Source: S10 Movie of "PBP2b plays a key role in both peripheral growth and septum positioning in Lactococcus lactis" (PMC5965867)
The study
L. lactis is an ovoid bacterium. The authors study PBP2b, a peptidoglycan transpeptidase linked to cell elongation, using fluorescent fusions, mutants and β-lactam antibiotics, in normal growth and in filaments.

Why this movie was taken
Cells of strain NZ3900 carrying a plasmid that expresses Venus-PBP2b (yellow fluorescent protein on the N-terminus of PBP2b, nisin-inducible promoter) were first made into filaments with methicillin (1 µg/ml), then put on an agar pad without methicillin and filmed. This is the wide-field epifluorescence channel only; yellow shows where Venus-PBP2b is. Cell outlines are not separately marked; the matching phase-contrast channel is S9 Movie. There is one panel, with no printed clock or scale bar. The frame interval for this movie is not clearly stated (other time-lapses in the paper used 5 or 10 min). The file has 210 frames but only about 21 distinct images, so many frames repeat.

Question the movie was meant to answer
Where is Venus-PBP2b in a filament after the antibiotic is removed, and does its distribution change over time?

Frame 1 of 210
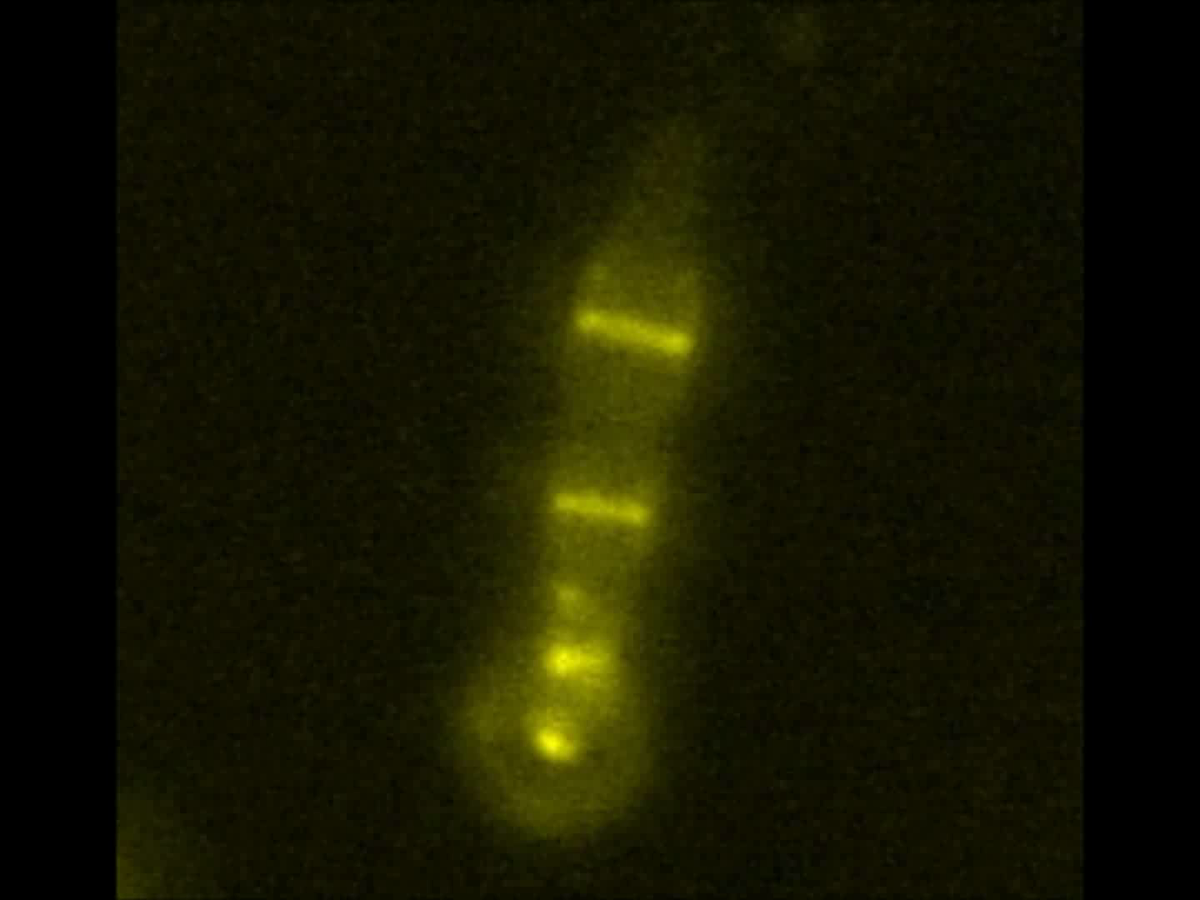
Lactococcus lactis normally stays ovoid by building two kinds of peptidoglycan at midcell: a septum that divides the cell, and a short band of side wall that lengthens it. PBP2b, a membrane-anchored transpeptidase, crosslinks new glycan strands and is linked to the elongation work. Methicillin probably blocked septation by acylating the division transpeptidase PBP2x, its preferred target in the related pneumococcus (PMC6386697), while PBP2b-dependent elongation continued and cells grew into filaments. Here the drug has been withdrawn, and the question is where Venus-PBP2b sits as the filament grows on and perhaps resumes dividing.

At the start, the filament already holds Venus-PBP2b at several separate sites along its length. Two narrow bands cross the whole width, with slightly brighter ends, as expected for a ring at the wall seen from the side; a filled septal disc could look similar in wide-field. Toward one pole, a shorter band, a faint spot and a compact bright focus lie closer together. The halo there is out-of-focus light, because the matching phase-contrast movie (S9) shows a narrow, undivided pole. These smaller signals could be incomplete or tilted rings, or clumps of overexpressed fusion. A weaker glow fills the rest, probably dispersed membrane protein. In S9 the two bands sit in barely visible dips, while the deeper waist between them carries no band. So the filament probably keeps multiple potential wall-synthesis sites, although localization alone does not show that the enzyme is active.

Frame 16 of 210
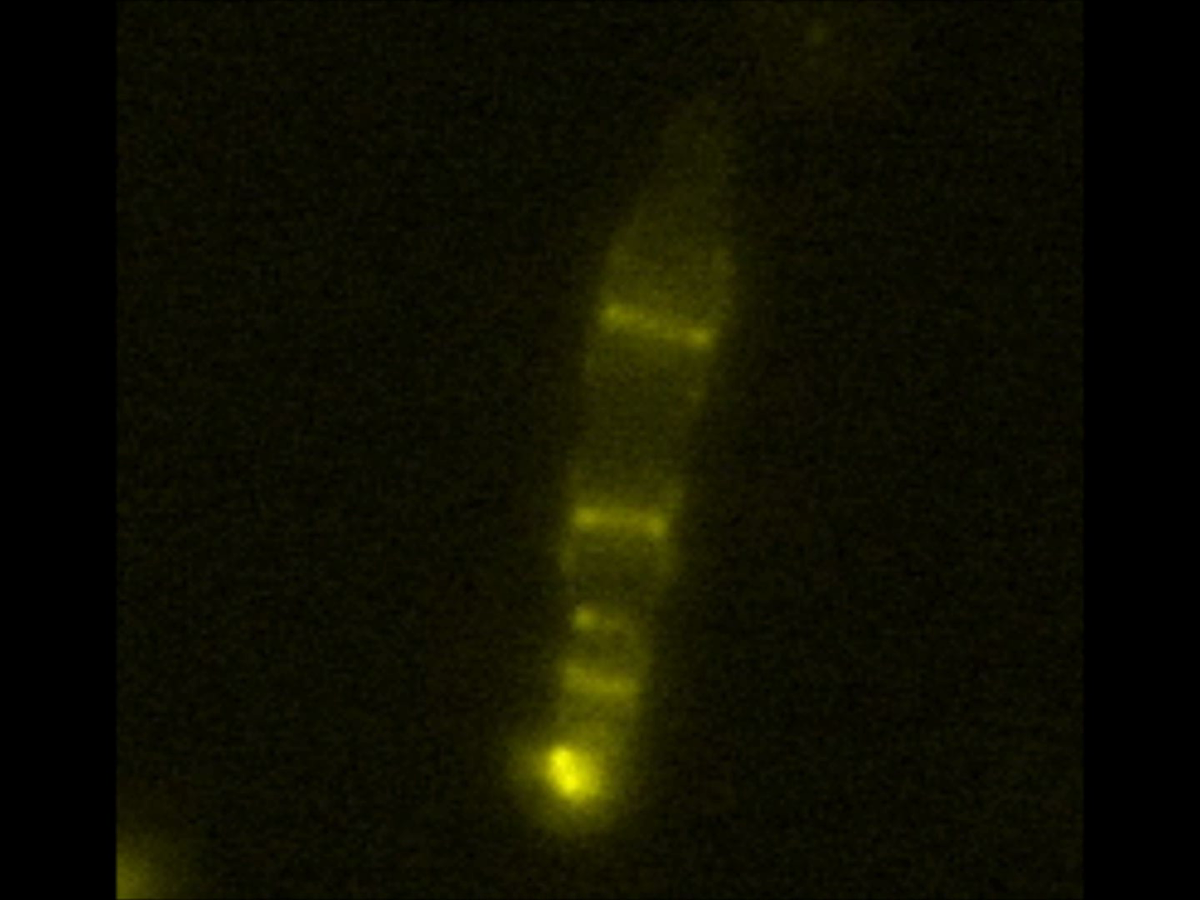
The filament lengthens by about 10% in the matching phase movie (S9) while keeping its Venus-PBP2b sites in the same order. The gap between the two clearest bands widens by about 11%, and the shorter gaps toward the bright end by roughly 4–13%. Axial wall insertion at or beside several sites would spread them this way, though flattening of a tilted filament onto the pad could contribute. Division may already be restarting: in S9 the filament is now about 7–9% narrower at both bands, so shallow pinches are forming there. The bands themselves do not measurably shorten, so a change this small is seen only in the outline.

Near the bright end, the short band now spans the filament and the faint spot extends into a weak band with one brighter edge. Both fit rings, but sharper focus could reveal existing rings as easily as recruitment could complete them. The broad halo there has shrunk sharply, as expected if it was out-of-focus light. Faint wall spots also flank the band nearer the bright end, perhaps early marks of further sites.

Venus-PBP2b now looks strongest in the terminal focus, as either a clump or a tilted ring. Focus, bleaching or display scaling could explain the dimmer bands, so this does not establish transfer of protein to the end.

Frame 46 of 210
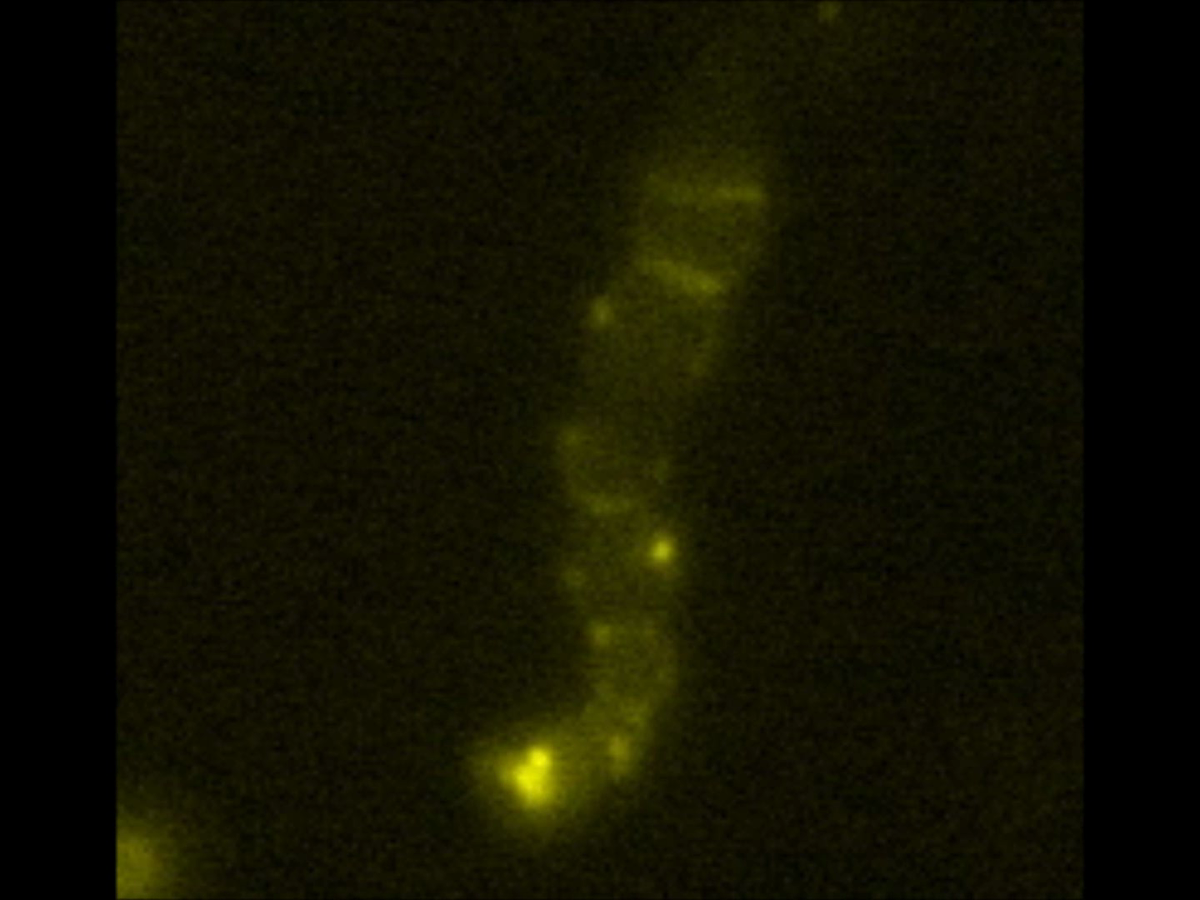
The filament is resuming division while it adds Venus-PBP2b sites beside its old ones, as a growing ovococcus would when it marks the division sites of future daughters. Beyond the old band farthest from the bright end, paired wall spots become a full-width band, and weaker spots also appear on that band's other side. The next old band gains spot pairs at similar distances on both sides, probably rings seen edge-on. Some faint wall enrichments were already present here, so recruitment to pre-marked sites is possible.

These two old bands are now about 20% farther apart, strengthening the case for axial wall insertion between them. The second is dimmer and distinctly shorter, and the matching phase movie (S9) confirms constriction: the neck there has closed to about 40% of the width beside it. The other old band also lies in a deepening notch.

Near the bright end, the filament bends sharply and its old band gives way to spots. In S9 a third notch sits exactly at this bend, so the terminal daughter is pivoting at a constricting division site. One compact site now lies on the terminal daughter's side of the notch, and two faint bands lie on the other side. The terminal focus persists at the old pole, more like a clump than a ring that follows this cycle.

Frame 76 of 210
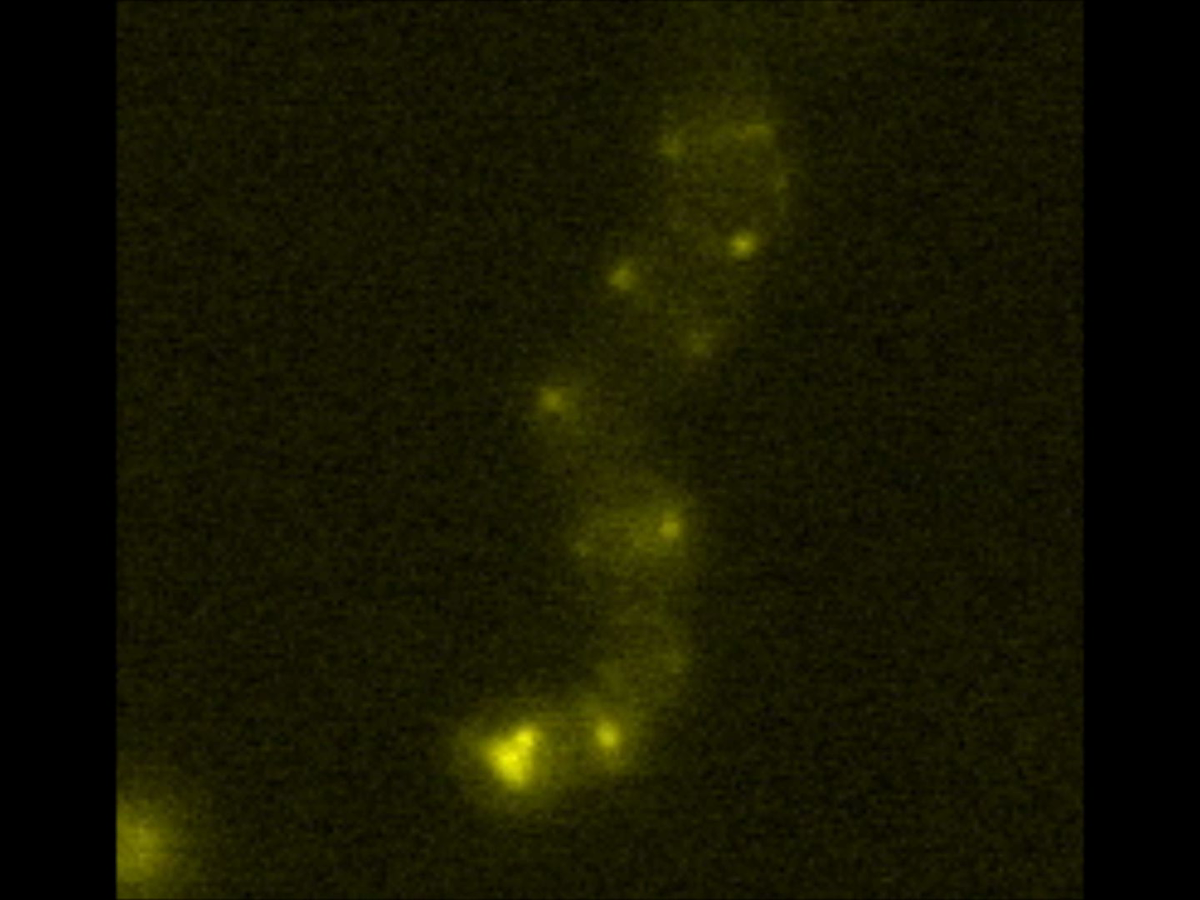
The filament is probably shifting Venus-PBP2b from its old sites to the newer ones beside them, as ovococci do when a division ends and daughters build their own midcell sites. The band at the constriction fades first and is now lost, while the flanking ring nearer the bright end keeps its paired wall spots. The matching phase movie (S9) shows why: the neck there has narrowed to a faint bridge or a finished septum, so two daughters now meet end to end. The zigzag comes from these daughters pivoting at the septum, which pushes outward the lone wall spot of the daughter beyond it.

The old band farthest from the bright end reduces to one wall spot as the S9 neck there closes to about half its earlier width. So loss of a crossing band goes with late constriction at both sites. The newer sites on either side of this second neck have moved about a fifth apart, so wall is probably still being inserted between them, though the bending contributes.

Softer focus now could hide weak bands, so their loss need not mean PBP2b has left completely. The terminal clump persists, and a compact focus has brightened inside the terminal daughter, beside the bend.

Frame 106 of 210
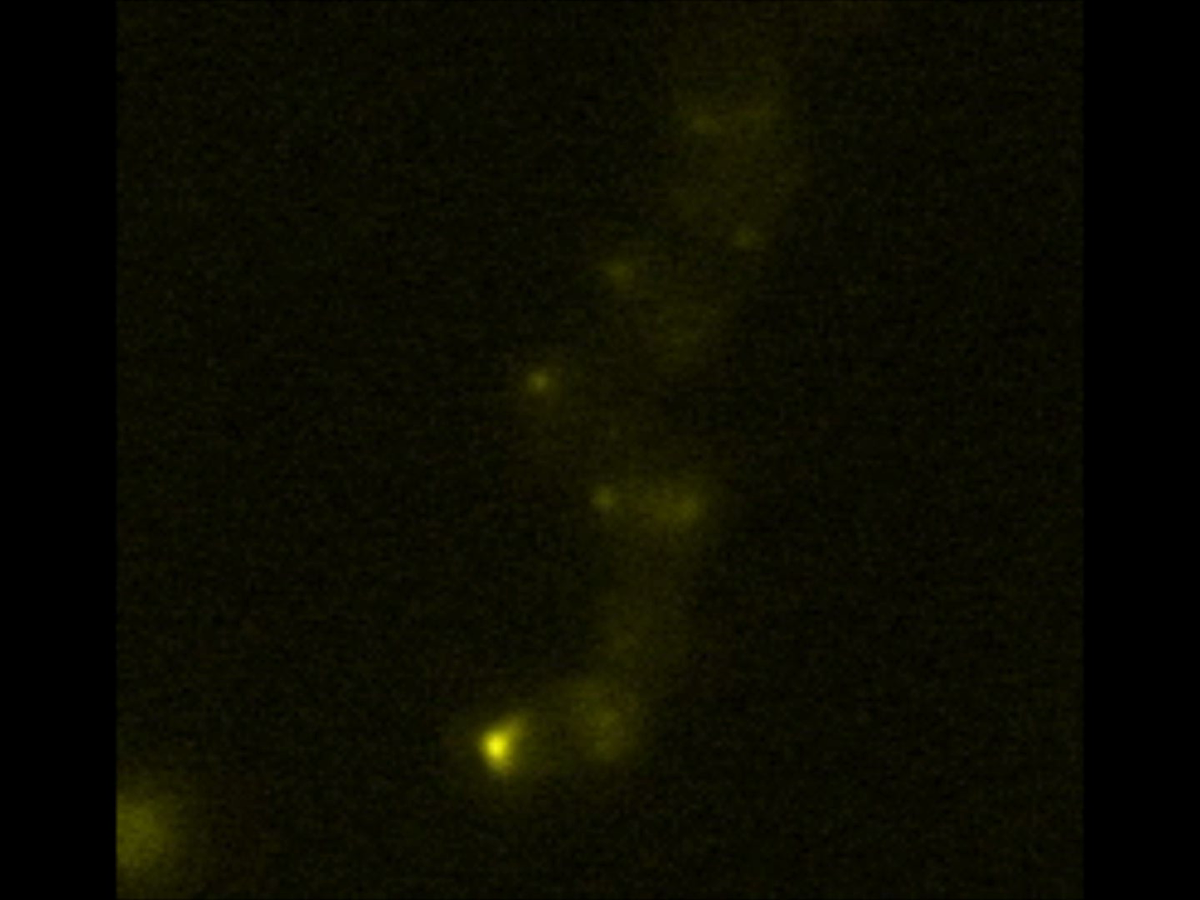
The daughters keep growing between the newer Venus-PBP2b sites, and they now slide past one another at the finished or nearly finished septum. The ring flanking the lost band has moved about 18% farther from the terminal focus, while its distance to the next ring away from the bright end has shrunk by about 13%. In the matching phase movie (S9), the pole of the daughter carrying this ring slips sideways past the pole of its neighbour, and the neighbour tilts. So the "fold" is two separating cells, and growth shortens the straight-line gap between their rings without compressing an undivided filament. The lone wall spot lies near the tilting neighbour's pole and is carried outward with it.

That flanking ring now shows as a full-width band, little changed in width, so it gives no sign of constriction. The compact focus beside the bend briefly resolves into a short band across the terminal daughter, so it is more likely a ring than a clump, before blurring. The terminal daughter itself lengthens in S9, which this ring could support.

Other spots fade and return, probably with focus. Cells and background dim together at the end, so the lower signal is not evidence of PBP2b loss.

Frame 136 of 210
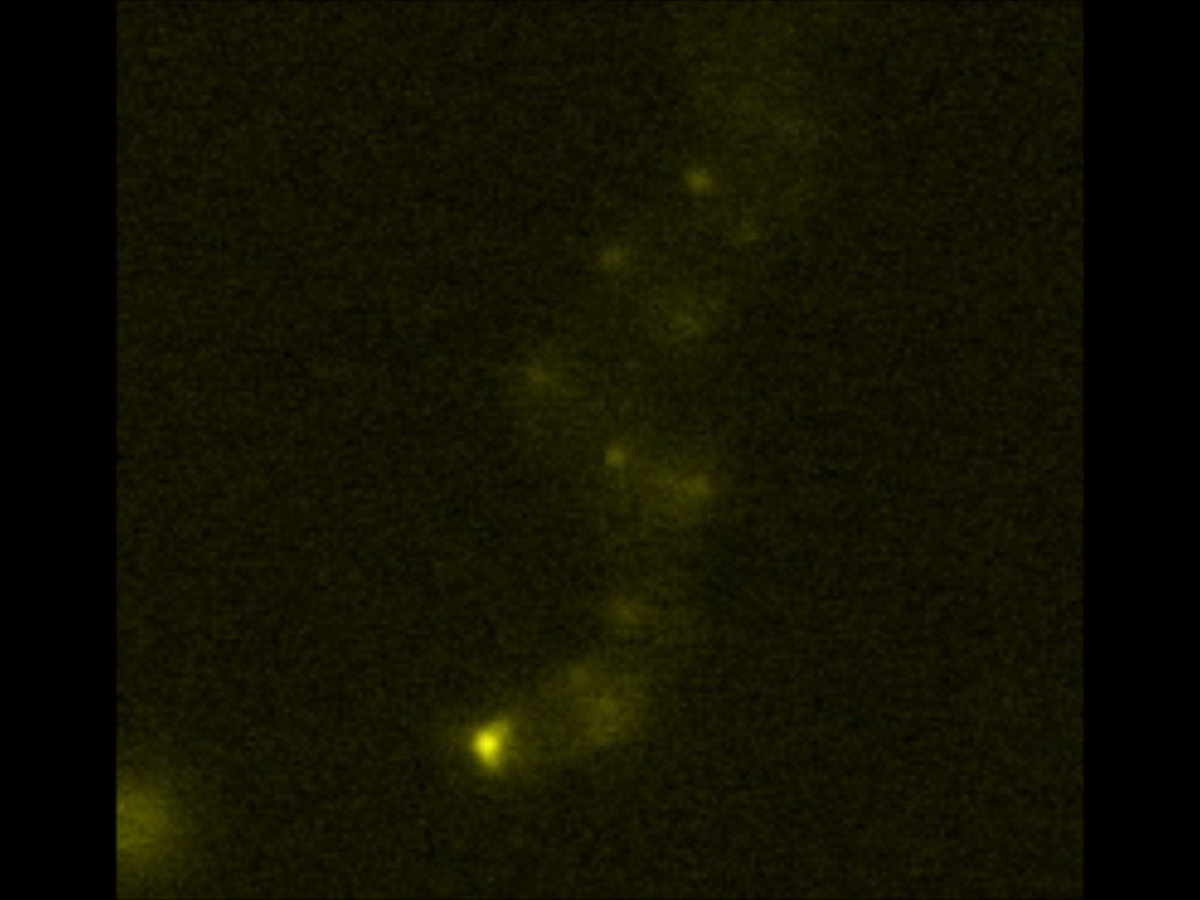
The two cells near the bright end are probably still inserting side wall: the ring flanking the lost band has moved another 13% or so from the terminal focus, and the matching phase movie (S9) shows both cells lengthening. The ring's paired wall spots stay equally far apart, so it still shows no constriction. A faint Venus-PBP2b enrichment appears at the wall about midway between this ring and the bend, close to the narrow waist of that cell, where its next division could form. Faint bands lay in this stretch soon after the flanking sites first appeared, so it may be an old weak site brightening or coming into focus.

The separated daughters slide further past each other. The ring tilts with its cell, and its nearer edge closes by about a sixth on the outward-pushed wall spot of the neighbouring cell.

Farther out, the newer outer band disappears just as the S9 outline pinches in at its position, to about 60% of its starting width. This repeats the loss of a crossing band during constriction seen earlier. A wall spot appears opposite the single spot left from the old band. Their spacing is far wider than the closed neck at that old band, so they are not two edges of its ring; the new spot lies on the wall of the round daughter between the two necks. The terminal clump persists.

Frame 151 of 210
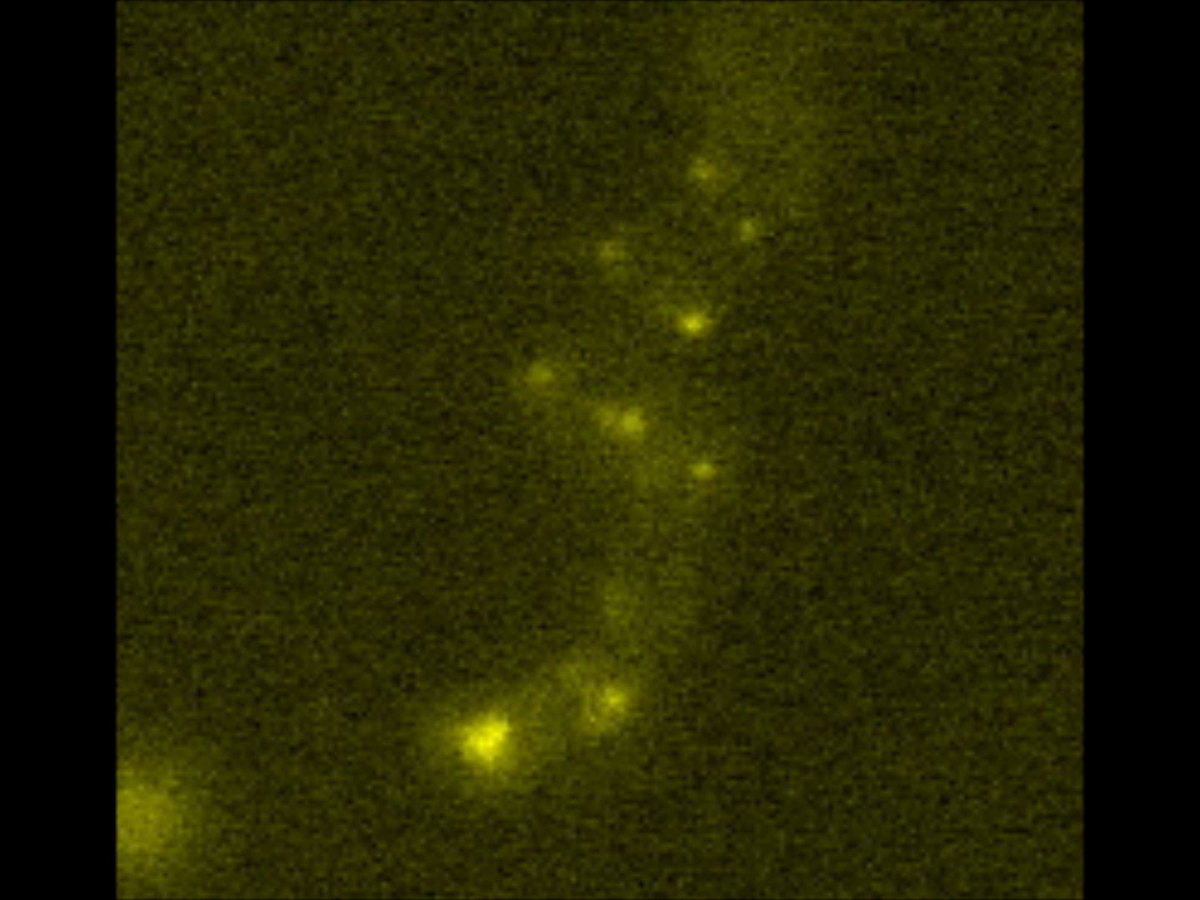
The chain still keeps Venus-PBP2b at wall sites in most of its cells. In the cell beyond the fold, one pair of wall spots sits square across the axis, as an edge-on ring would. The outermost pair is about a third closer together, but in the matching phase movie (S9) it lies obliquely on the flank of a round daughter, and both necks of that daughter are narrower than the pair. So its spacing, which does not change, is not a measure of constriction, and these spots may belong to different sites.

Side-wall insertion near the bright end probably continues: the flanking ring moves another 8% or so from the terminal clump, keeping its width while tilting further. In S9 the free end of this cell now rounds into a lobe and a neck forms close to the ring. So a next division is starting at or beside this younger PBP2b site, even though its wall spots have not drawn together.

The ring's inner spot now looks double, in line with the outward-pushed spot. It lies where the two separated cells touch, so one part probably belongs to each cell: the inner edge of the flanking ring, and the inner edge of the neighbour's ring whose outer edge is the "lone" spot.

The faint midway enrichment stays diffuse, so a new site there remains unproven. Cells and background brighten together, which is no evidence of more PBP2b.

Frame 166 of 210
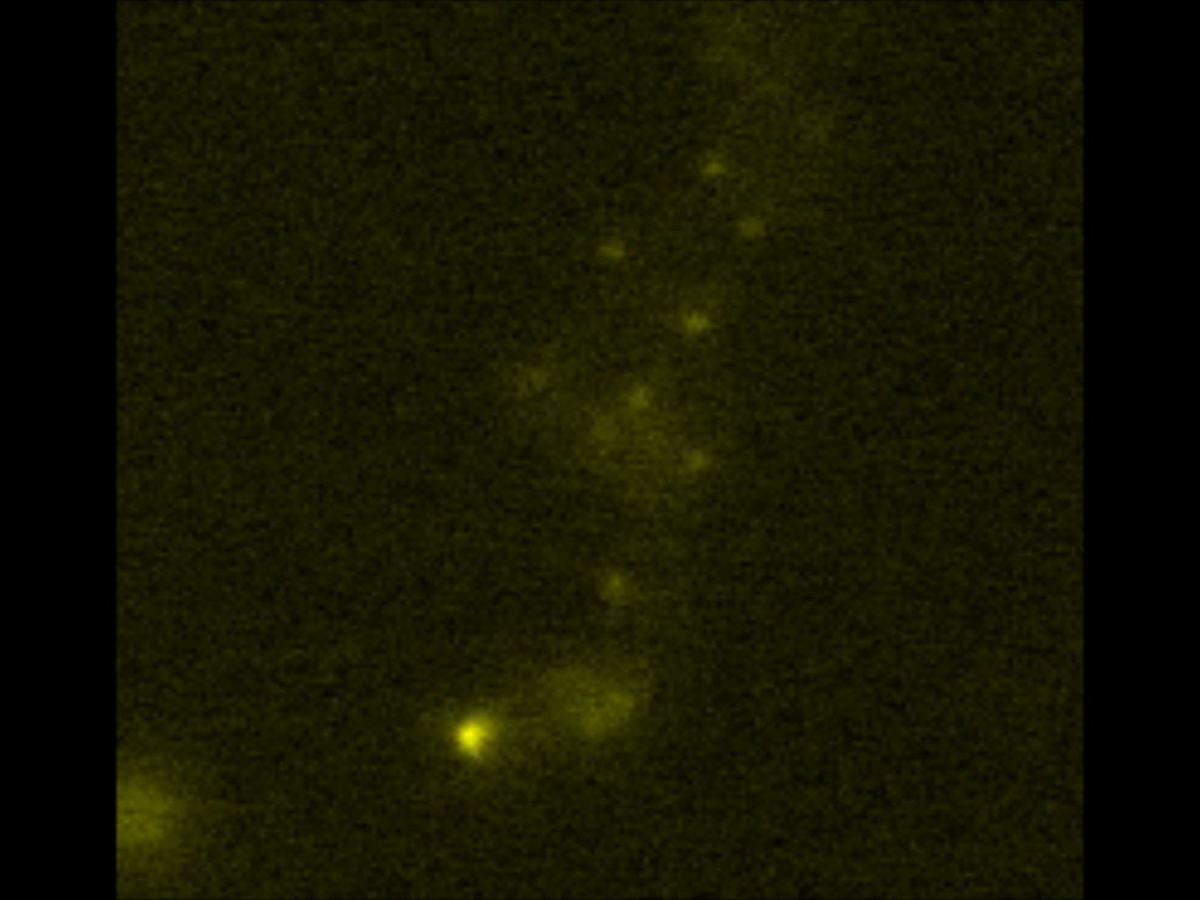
The cell between the fold and the bend probably holds a Venus-PBP2b site near its waist. The diffuse enrichment there has condensed into a compact spot at one wall, and in the matching phase movie (S9) it lies at or just beside the narrowing waist, as expected if this cell uses the site for growth before its next division. The opposite edge is not resolved, and the terminal clump is also sharper, so better focus could contribute. The site in the terminal daughter has blurred into a broad patch, perhaps by tilting out of plane, so this is not clear evidence that PBP2b left it.

Where the separated cells touch, the double spot has split into one distinct edge and one diffuse edge. The spacings now show which edges pair. The diffuse edge lies one ring's width from the outward-pushed spot, square across the neighbouring cell. The distinct edge lies one ring's width from the flanking ring's outer edge and turns with the rounded lobe. So two rings meet here, one in each cell. The flanking ring is about 5% farther from the terminal clump, consistent with continued side-wall insertion.

The two outer pairs keep their widths. S9 shows the outer neck still narrowing, so constant wall-spot spacing does not mean that division has stopped. Cells and background again dim together.

